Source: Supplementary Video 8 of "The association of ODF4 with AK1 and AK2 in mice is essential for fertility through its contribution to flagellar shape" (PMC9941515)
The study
The authors delete the Odf4 gene in mice with CRISPR/Cas9 and compare the shape, movement and energy metabolism of Odf4-/- and normal (Odf4+/+) spermatozoa. ODF4 is a protein of the outer dense fibers, cytoskeletal rods that run along the sperm flagellum.

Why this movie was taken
It is the detergent step of a demembranation assay, filmed before, during and after treatment in both genotypes. This clip shows Odf4-/- mouse spermatozoa. Sperm first swim in TYH medium for 90 min, then are moved into a solution with 0.1% Triton X-100, which disrupts the plasma and mitochondrial membranes but leaves the axoneme and cytoskeleton in place. ATP is added only in a later step, filmed separately. Single panel, greyscale transmitted light, no fluorescent marker; Leica DMi8 microscope. No clock or scale bar is visible in the frames supplied, and the frame interval of this file is not stated; a sperm head is about 7 µm long.

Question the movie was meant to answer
What do the shape and movement of Odf4-/- spermatozoa look like after detergent treatment, before ATP is supplied?

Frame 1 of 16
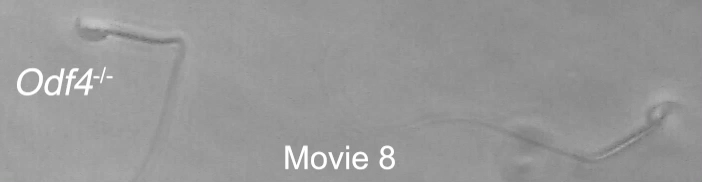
The cells here are two mouse spermatozoa lacking ODF4, each with a hook-shaped head and a long flagellum. Along the flagellum, nine microtubule doublets surround a central pair to form the axoneme, whose dynein motors use ATP to slide the doublets and so bend the tail. Outer dense fibers flank the doublets and stiffen the tail. Mitochondria wrap the midpiece, and a fibrous sheath, which anchors glycolytic enzymes, surrounds the principal piece beyond it.

Triton X-100 strips the plasma and mitochondrial membranes, so soluble ATP should wash out and leave dyneins without fuel. Any bend that depends on membranes, trapped cytoplasm or active motors should then relax, whereas one built into the cytoskeleton should persist.

Both flagella are angled where the thick midpiece gives way to the thinner principal piece, near the annulus. In one cell the tail turns sharply, by close to a right angle; in the other the turn is more open, and the principal piece continues in a gentle curve. Neither tail is folded back on itself. The bend's position suggests a mechanical weak point at this junction, but a single frame cannot separate a fixed kink from a moment in a beat, nor show how far demembranation has gone.

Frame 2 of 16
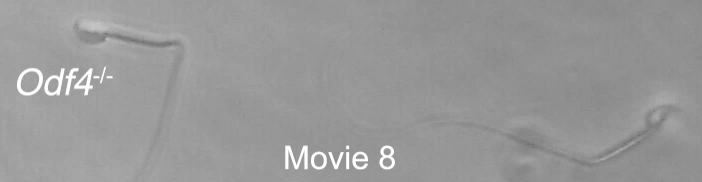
Neither flagellum beats over this interval. The sharper turn, about 95° away from straight, and the more open one, about 50°, are unchanged. Both cells shift together by about half a micrometre, which suggests passive movement of the fluid or stage rather than swimming. The distal tail of the more open cell can now be followed past its gentle arch into a broad hook that curves the opposite way, so most of this flagellum is visible and forms a shallow S. Part of the same hook can be made out in the previous frame, so the tail has come into view rather than bent.

Stillness is what dyneins without ATP would produce, although these frames cannot show whether the cells were already immotile before the detergent. Two cells both returning to the same beat phase by chance is unlikely, so the angles now look more like held postures than moments in a stroke. What holds them is unresolved: a deformed cytoskeleton, dyneins locked in rigor, or membrane not yet removed are all possible. Persistence over later frames would rule out a transient bend, but not rigor.

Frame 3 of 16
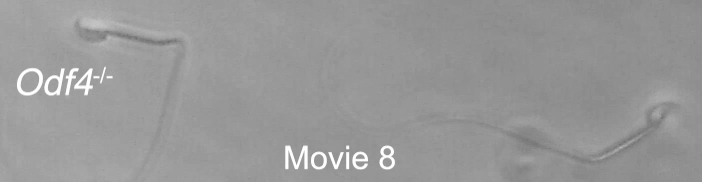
Both flagella remain motionless, with no sign of a beat in the midpiece or in the visible principal piece. Each cell keeps its own angle at the midpiece-principal piece junction, the sharply bent cell keeps the shallow curve of its midpiece, and the distal hook of the other stays in view. The two cells move back together most of the way to where they began, without changing shape. An out-of-focus particle beside one tail does not move with them, so this is fluid rocking both cells, or a stage movement if the particle lies on the optics. Two swimming cells would not move in step.

A third matching view makes a coincidence of beat phase still less likely, so these are probably static postures, at least over the time sampled. That fits dyneins with too little ATP to slide the doublets, but does not show that ATP loss is the cause. Nor does the constant angle show that the junction is stiff: a shared shift puts little bending load on the tail, so even a loose hinge could keep its angle. A set deformation and rigor crossbridges therefore both remain possible.

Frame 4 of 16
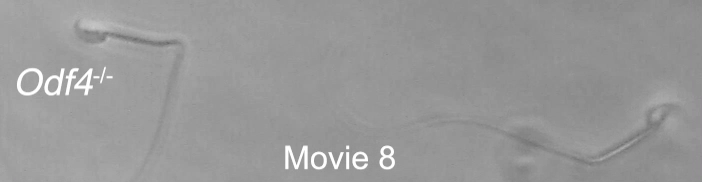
Neither spermatozoon beats over this interval: each midpiece and each clearly visible stretch of principal piece keeps its shape, and both angles at the midpiece-principal piece junction are unchanged. Both cells again shift together by only about a quarter of a micrometre, so neither is swimming.

The thin distal tail of the more open cell looks doubled, as two parallel lines that follow it into the terminal hook and lie farther apart toward the tip. That is how defocus fringes look when a tail gradually leaves the focal plane, so the end of this flagellum probably lies at a different height from its midpiece. The outer dense fibers taper and end before the tip, which makes this the most flexible region, yet its hook keeps its shape and place apart from the shared shift. It shows neither passive bending nor a travelling bend of the kind dyneins would drive.

The stillness remains consistent with ATP-depleted dyneins, but adds nothing to separate rigor from a set deformation at the junction.

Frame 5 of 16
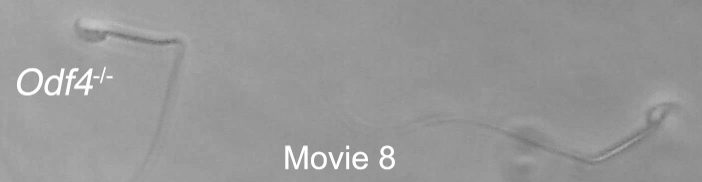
Both spermatozoa stay motionless, and neither angle at the midpiece-principal piece junction opens or closes. The faint distal tail of the more open cell is again hard to trace, with no displaced bend along it, so its changing visibility is more likely a matter of focus or contrast than of movement.

The flagella also stay in one piece: no fibers splay from the midpiece, and no doublets slide out at the bend. At this resolution, the axoneme and outer dense fibers therefore seem to remain bundled, as expected if the detergent spares the cytoskeleton. Each midpiece keeps its thickness, so no further stripping of the mitochondrial sheath is visible over this interval. That does not show whether its membranes are intact, because permeabilized mitochondria can leave remnants around the fibers. The still posture remains compatible with ATP-starved dyneins, with its cause at the junction unresolved.

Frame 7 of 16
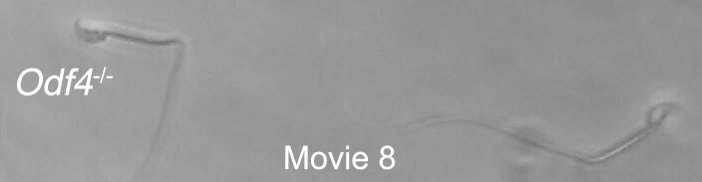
The two spermatozoa remain still, and their flagella keep the same shape throughout, with both junction angles unchanged. The faint hook at the end of the more open cell's tail also stays in place to within a fraction of a micrometre, so even this flexible region shows no residual beat.

The heads keep their places, which raises a possibility not yet considered: the cells may be stuck to the glass. Adhesion at the head alone would not explain the stillness, because a tethered sperm with working dyneins still whips its tail. The lack of any beat therefore still fits motors without ATP. A tail attached along its length could have its bend held by the glass. That is less likely for the whole tail of the more open cell, whose end appears to lie out of the focal plane of its midpiece. Both cells also rocked in step earlier while a nearby particle stayed put, which suggests that they were free to move if that particle lies on the glass. Adhesion thus joins rigor crossbridges and a set deformation of the cytoskeleton, but as a weaker candidate. Two cells bent at the same anatomical site would still suggest that this junction is where the tail tends to bend, but two cells are a small sample.

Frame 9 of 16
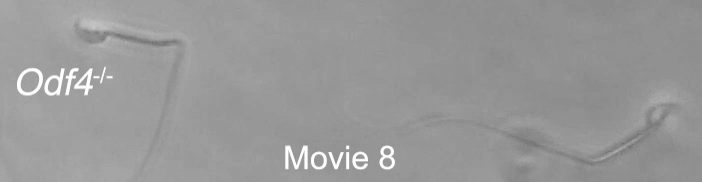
Neither spermatozoon moves on its own over this interval: the heads stay in place, both junction angles hold, and no bend travels along either principal piece. The lack of beating continues to fit dyneins without usable ATP.

The shape of the bends says a little more about what holds them. In sea urchin sperm, abrupt ATP removal can freeze the beat as rigor waves, smooth curves spread along the flagellum. Here each tail turns over a very short length where the midpiece ends, while the midpiece beside it is nearly straight or only shallowly curved. The Odf4+/+ sperm in the matching detergent clip are motionless too, but their visible tails curve smoothly, without such a turn. So local a bend probably reflects weakness or deformation at the junction more than a frozen beat, although rigor crossbridges could still help to hold it, as could adhesion to the glass. The more open cell's principal piece, which arches gently and then reverses into its terminal hook, could be a rigor wave or passive shape. Adding ATP would help separate these: rigor should release, whereas a set kink should remain.

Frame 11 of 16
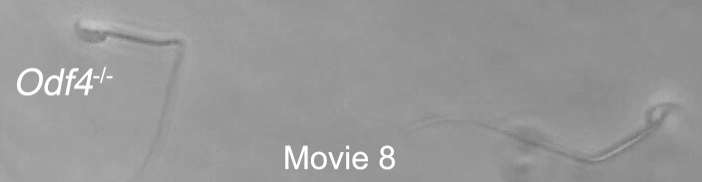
Both spermatozoa stay motionless, and each keeps its angle where the midpiece meets the principal piece. The faint distal tail of the more open cell keeps both its contrast and its hooked course, with no beat along it.

The held angles bear on one further explanation, osmotic swelling. Mouse sperm that cannot regulate their volume angulate or coil their tails, which relieves tension in the swollen membrane (PMC6066314), so opening the membrane should let such a tail unfold. In the matching clip before detergent, Odf4-/- sperm are folded into tight hairpins, with a swelling at the fold. Here the turns are open and neither junction carries a swelling, so much of the unfolding probably took place before filming. What remains does not change, so membrane tension is an unlikely cause of the residual bend if the membranes are already permeabilized. That leaves the cytoskeleton, rigor crossbridges or adhesion to the glass. A junction can also bend independently of osmotic pressure, as in mice whose sperm lack the annulus (PMC7827751). These frames do not show how complete the extraction is, and different cells were filmed before and after.

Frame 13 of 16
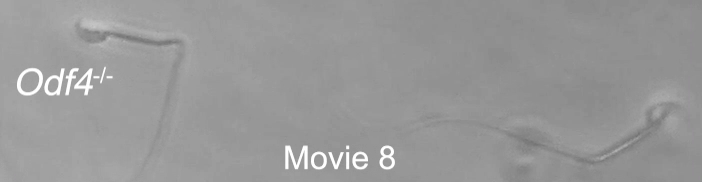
Neither spermatozoon moves over this interval: the heads stay put, both junction angles hold, and no bend starts in the midpiece or travels into the principal piece. The flagella do not even twitch, so there is no sign of leftover ATP driving weak or local doublet sliding, as expected if the detergent solution has left the dyneins without fuel.

The steadiness of the two angles contrasts with the difference between them. If the junction is deformed, it is probably not set to one fixed angle; the extent of deformation could vary from cell to cell, or each tail could have stopped at a different position on a weak hinge. Part of the difference could also be projection, since a bend tilted out of the focal plane shows a different angle. Rigor crossbridges and adhesion to the glass remain possible as what holds each posture.

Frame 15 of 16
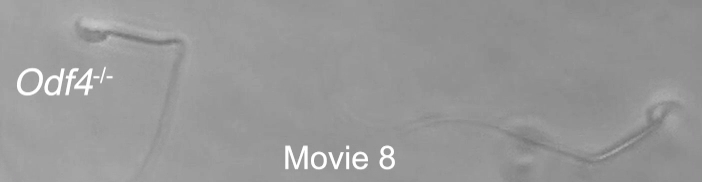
Neither spermatozoon beats over this interval: the heads, the midpieces and both junction angles hold, so the dyneins still produce no visible sliding, as expected without ATP. The far tail of the more open cell keeps its course into the terminal hook. Part of this distal region still looks doubled. The two lines lie no farther apart than in earlier frames, so they are probably defocus fringes rather than doublets progressively fraying after extraction.

The stillness has a limit as evidence about the junction. A principal piece this long should be turned only very slowly by thermal motion, so even a freely hinged tail could look fixed in a short clip. The movie therefore shows bent, immotile Odf4-/- sperm in detergent, but whether the junction is rigidly set, loosely hinged, held by rigor or stuck to the glass remains open.

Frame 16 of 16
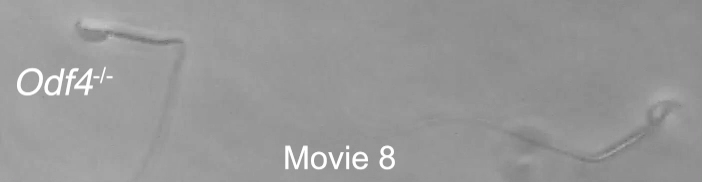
Neither spermatozoon has moved by the end of the clip: both heads stay in place, each tail keeps its angle where the midpiece meets the principal piece, and no bend travels. The whole image is softer in this frame, which accounts for the fainter distal tail and the less distinct doubling in the more open cell. It could also make that cell's turn look slightly rounder, so there is no sign of relaxation at the junction.

In the sampled frames, these two Odf4-/- sperm stay bent and motionless in detergent, as expected if their dyneins lack ATP. The matching Odf4+/+ clip supports that reading of the stillness, because those sperm are motionless in detergent too, while their visible tails lack a sharp turn at the junction. The bend may therefore depend on genotype, but only a few cells of each are in view. In the separate ATP clip an Odf4-/- sperm beats and flexes through its junction with at most a slight kink, so losing ODF4 does not abolish dynein function, and a permanent sharp kink is not universal. Whether these two tails would straighten and beat is not shown, and how losing ODF4 would weaken the junction is still an inference.

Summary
The mouse sperm flagellum bends when axonemal dyneins use ATP to slide microtubule doublets, while outer dense fibers and the fibrous sheath stiffen the tail. Triton X-100 permeabilizes the membranes and should let soluble ATP escape, leaving an unfueled cytoskeleton. From frame 1 to frame 16 (real times are unknown), two Odf4-/- spermatozoa neither swim nor beat. One tail turns by about 95° and the other by about 50°, both where the midpiece gives way to the principal piece, and both turns hold in frames 4, 7, 13 and 16. Early on, the two cells rock together by about half a micrometre without changing shape, which is passive. The more open cell's principal piece arches gently and then reverses into a faint terminal hook (frames 2-5 show it best). That hook keeps its place, so the flexible end does not beat either, and neither flagellum visibly frays.

The clip begins in detergent, so any unfolding caused by membrane removal could already be complete. The constant angles argue only against membrane tension holding the remaining bend.

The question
In detergent without added ATP, these Odf4-/- spermatozoa are immotile and bent at the midpiece-principal piece junction, but not folded into a hairpin. Frames 1, 4, 7, 13 and 16 show this, so the movie answers the descriptive question clearly for two cells. For Odf4-/- sperm in general the answer is partial, because the sample is small. The paper's supplement lists the treated Odf4-/- shape as straight, which fits these cells only as an opening of the hairpin, not as a fully straight tail.

The companion clips place this result. Before detergent, several Odf4-/- sperm beat while folded into tight hairpins. In detergent, Odf4+/+ sperm are also motionless, so the stillness is expected from the treatment rather than the genotype; their visible tails curve smoothly without a sharp junction turn. With ATP, an Odf4-/- sperm beats and flexes through its junction, so its motors work. These are different cells, so they suggest that detergent opens the fold and that the residual turn goes with losing ODF4, but do not prove either.

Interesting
First, both tails bend at the end of the midpiece and hold different angles (frames 1-16). The junction may be a weak hinge, deformed to different extents. I am confident of the site but unsure of the mechanism, since rigor, adhesion or projection could contribute. Gentle flow or micropipette bending of free cells, with and without ATP and vanadate, plus electron microscopy of the annulus and dense fibers, would test it.

Second, neither junction carries a visible cytoplasmic droplet (frames 1-16), whereas the folds of untreated Odf4-/- sperm are bulbous in the companion clip, and the supplement lists a droplet as present before detergent and absent after. Detergent may therefore remove the droplet and let the fold open. The association is moderately supported, but the causal order is a guess. Filming the same cells while Triton is added, and measuring angle and droplet together, would test it.

Third, the more open cell's principal piece keeps a shallow S, an arch that reverses into the terminal hook, without beating (frames 1-15). It could be passive curvature or a rigor wave; my confidence in either is low. Dynein crossbridges released with ATP plus vanadate should relax rigor but leave passive curvature.

